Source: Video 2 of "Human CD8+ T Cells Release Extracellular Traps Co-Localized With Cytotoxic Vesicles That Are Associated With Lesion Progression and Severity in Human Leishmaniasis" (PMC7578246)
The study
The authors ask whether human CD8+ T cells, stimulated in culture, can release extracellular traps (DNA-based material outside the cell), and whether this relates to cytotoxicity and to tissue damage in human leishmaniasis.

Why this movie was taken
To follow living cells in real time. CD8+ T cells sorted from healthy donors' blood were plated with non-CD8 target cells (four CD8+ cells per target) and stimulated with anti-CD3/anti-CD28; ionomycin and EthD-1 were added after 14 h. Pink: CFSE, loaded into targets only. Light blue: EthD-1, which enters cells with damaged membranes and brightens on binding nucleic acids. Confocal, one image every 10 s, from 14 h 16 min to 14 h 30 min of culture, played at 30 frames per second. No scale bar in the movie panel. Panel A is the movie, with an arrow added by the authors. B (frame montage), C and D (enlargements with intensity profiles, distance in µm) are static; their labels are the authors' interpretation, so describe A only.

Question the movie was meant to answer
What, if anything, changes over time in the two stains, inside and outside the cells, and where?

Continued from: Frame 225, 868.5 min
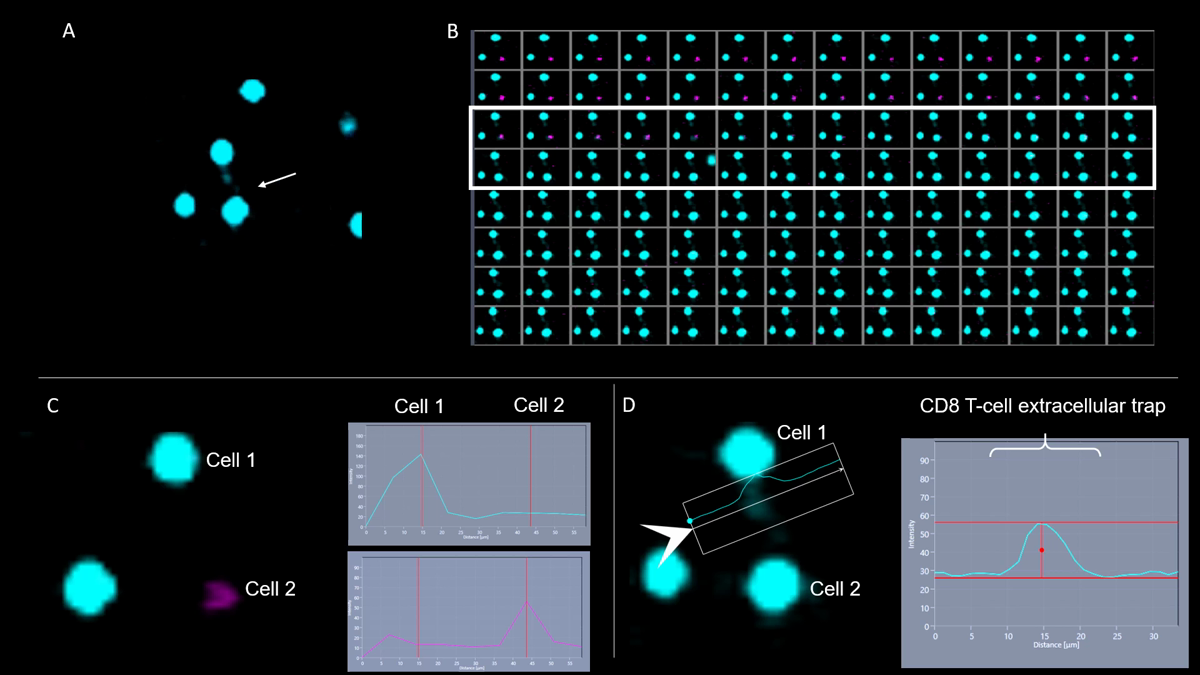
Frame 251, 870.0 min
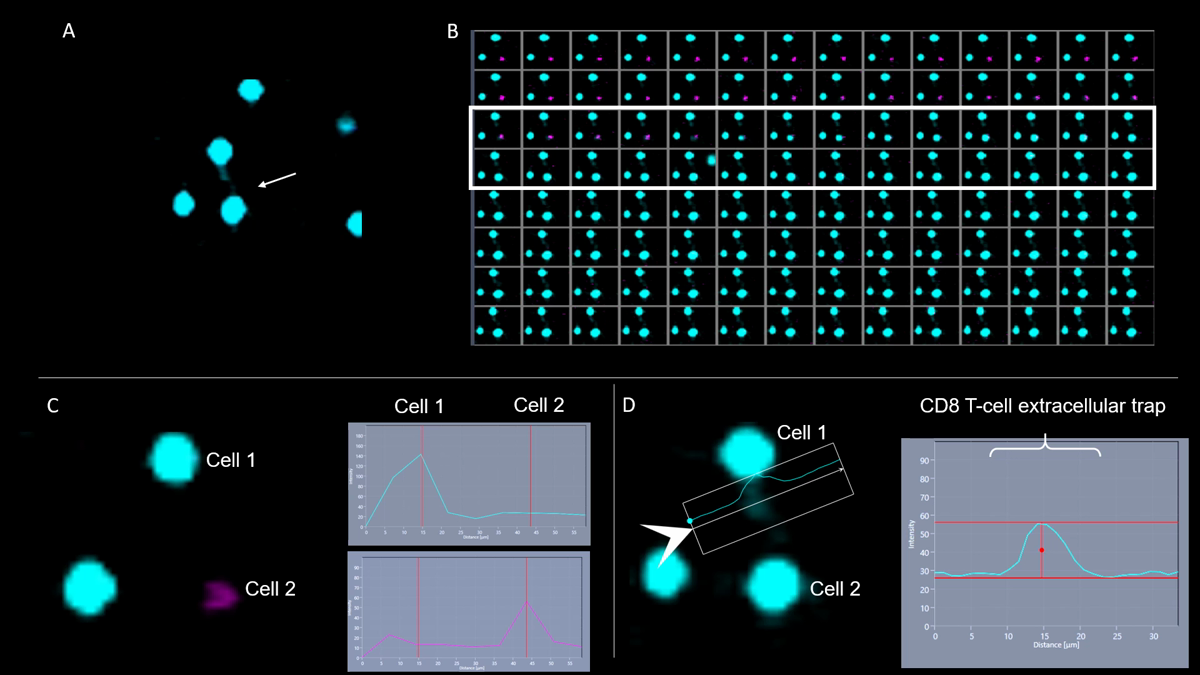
The strand of nucleic acid outlasts the burst that exposed it. It stays joined to the upper filled cell, and its faint segment above the dead target dims further, by about a third, then returns at the end, almost closing the gap. This recovery argues that the dimming was focus or flicker, not digestion or loosening. The brighter segment is now more evenly joined to the upper cell, as a flexible, anchored strand settling into the focal plane would look; no clear growth shows new release.

The target stays permeable and CFSE-free at a nearly steady size, with faint stain still at its lower edge, and no further cell takes up EthD-1.

The sequence supports extracellular nucleic acid associated with a probable CD8+ cell, but the target admitted dye before any visible strand reached it. Trap-mediated killing is therefore not shown: perforin or ionomycin could have opened the membrane, and the strand could include the target's own DNA. In neutrophils, ionomycin makes membranes porous and DNA then leaks slowly from the cells (PMC5423591), so it could account for both events. A CD8 label, DNase treatment and cells without ionomycin would help separate these.

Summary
CD8+ T cells usually kill through perforin and granzymes. Here anti-CD3/anti-CD28 activated them and ionomycin raised calcium, while EthD-1 reported nucleic acids exposed by membrane failure or lying outside cells. At 856.0 min several CFSE-negative cells, probably CD8+, were already permeable, and a very faint EthD-1 patch lay below one of them. A nearby CFSE-positive target excluded the dye.

The target's barrier began to fail at about 862.3 min, after its CFSE had started to decline, and its EthD-1 rose steadily. At about 863.2 min the patch, which had been brightening slowly, became about four times brighter between two images, lengthened and joined the upper cell. About six images later, at about 863.5 min, the target filled abruptly and its CFSE disappeared. A two-lobed body at 864.2 min was gone one image later, probably a floating dead cell or pair. From about 864.6 min a fainter segment nearly bridged the upper cell and the dead target, whose stained body enlarged until about 865.1 min. Both then reached a plateau, and the strand persisted to 870.0 min with slight changes in shape and brightness. The movie holds about 256 distinct images, too many for one every 10 s in 14 min, so the order is firm but intervals could be up to three times longer than the labels suggest.

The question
Partly answered. Inside cells, one target changes from CFSE-positive and EthD-1-negative (856.0 min) to weakly double-stained (862.7 min), then EthD-1-filled without visible CFSE (from about 863.5 min). Its membrane failed; its CFSE probably escaped, since both stains had shown together just before, although quenching by EthD-1 is possible. Outside cells, a faint EthD-1 patch beside the upper filled cell becomes an attached strand reaching almost to the target (864.2, 866.8 and 870.0 min). This supports extracellular nucleic acid, but the source cell has no CD8 label and the target may contribute. In the study's other video, fixed, stimulated CD8+ cells show far more extensive DAPI-stained strands, but neither video includes an unstimulated control. Because the target admits dye before any visible strand reaches it, the movie does not show that the strand killed it.

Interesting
1. The target admits dye in two phases: a weak signal rising for about a minute, then an abrupt filling. A small pore, perhaps partly repaired, may have given way to rupture, with dye reaching nuclear DNA only then. In other work, CD8+ cells and perforin can give weak cytosolic staining, unlike the bright nuclei of necrotic cells (PMC3171411). I am fairly sure of the sequence but not the cause. Faster imaging with a calcium reporter, with and without perforin inhibition or ionomycin, would test this.

2. The upper cell is already permeable when its strand lengthens, and it does so after the target's leak begins but before the target's abrupt filling. Its chromatin may burst out after death; in neutrophils, ionomycin makes membranes porous and DNA then leaks out (PMC5423591). The later, nearer segment may instead be the target's DNA. I am fairly sure of the order, but one pair could coincide by chance. Differently pre-labelling each population's DNA and scoring many pairs, with and without ionomycin, would test this.

3. The target's CFSE spot is less than half as wide as the EthD-1-filled body that replaces it, and that body first appears beside the spot before spreading over it. The target may have been shrunken, mostly below the detection limit or out of focus, or an unlabelled CD8+ cell touching it may have died instead. My confidence is low. Z-stacks with transmitted light and a CD8 label would distinguish these.

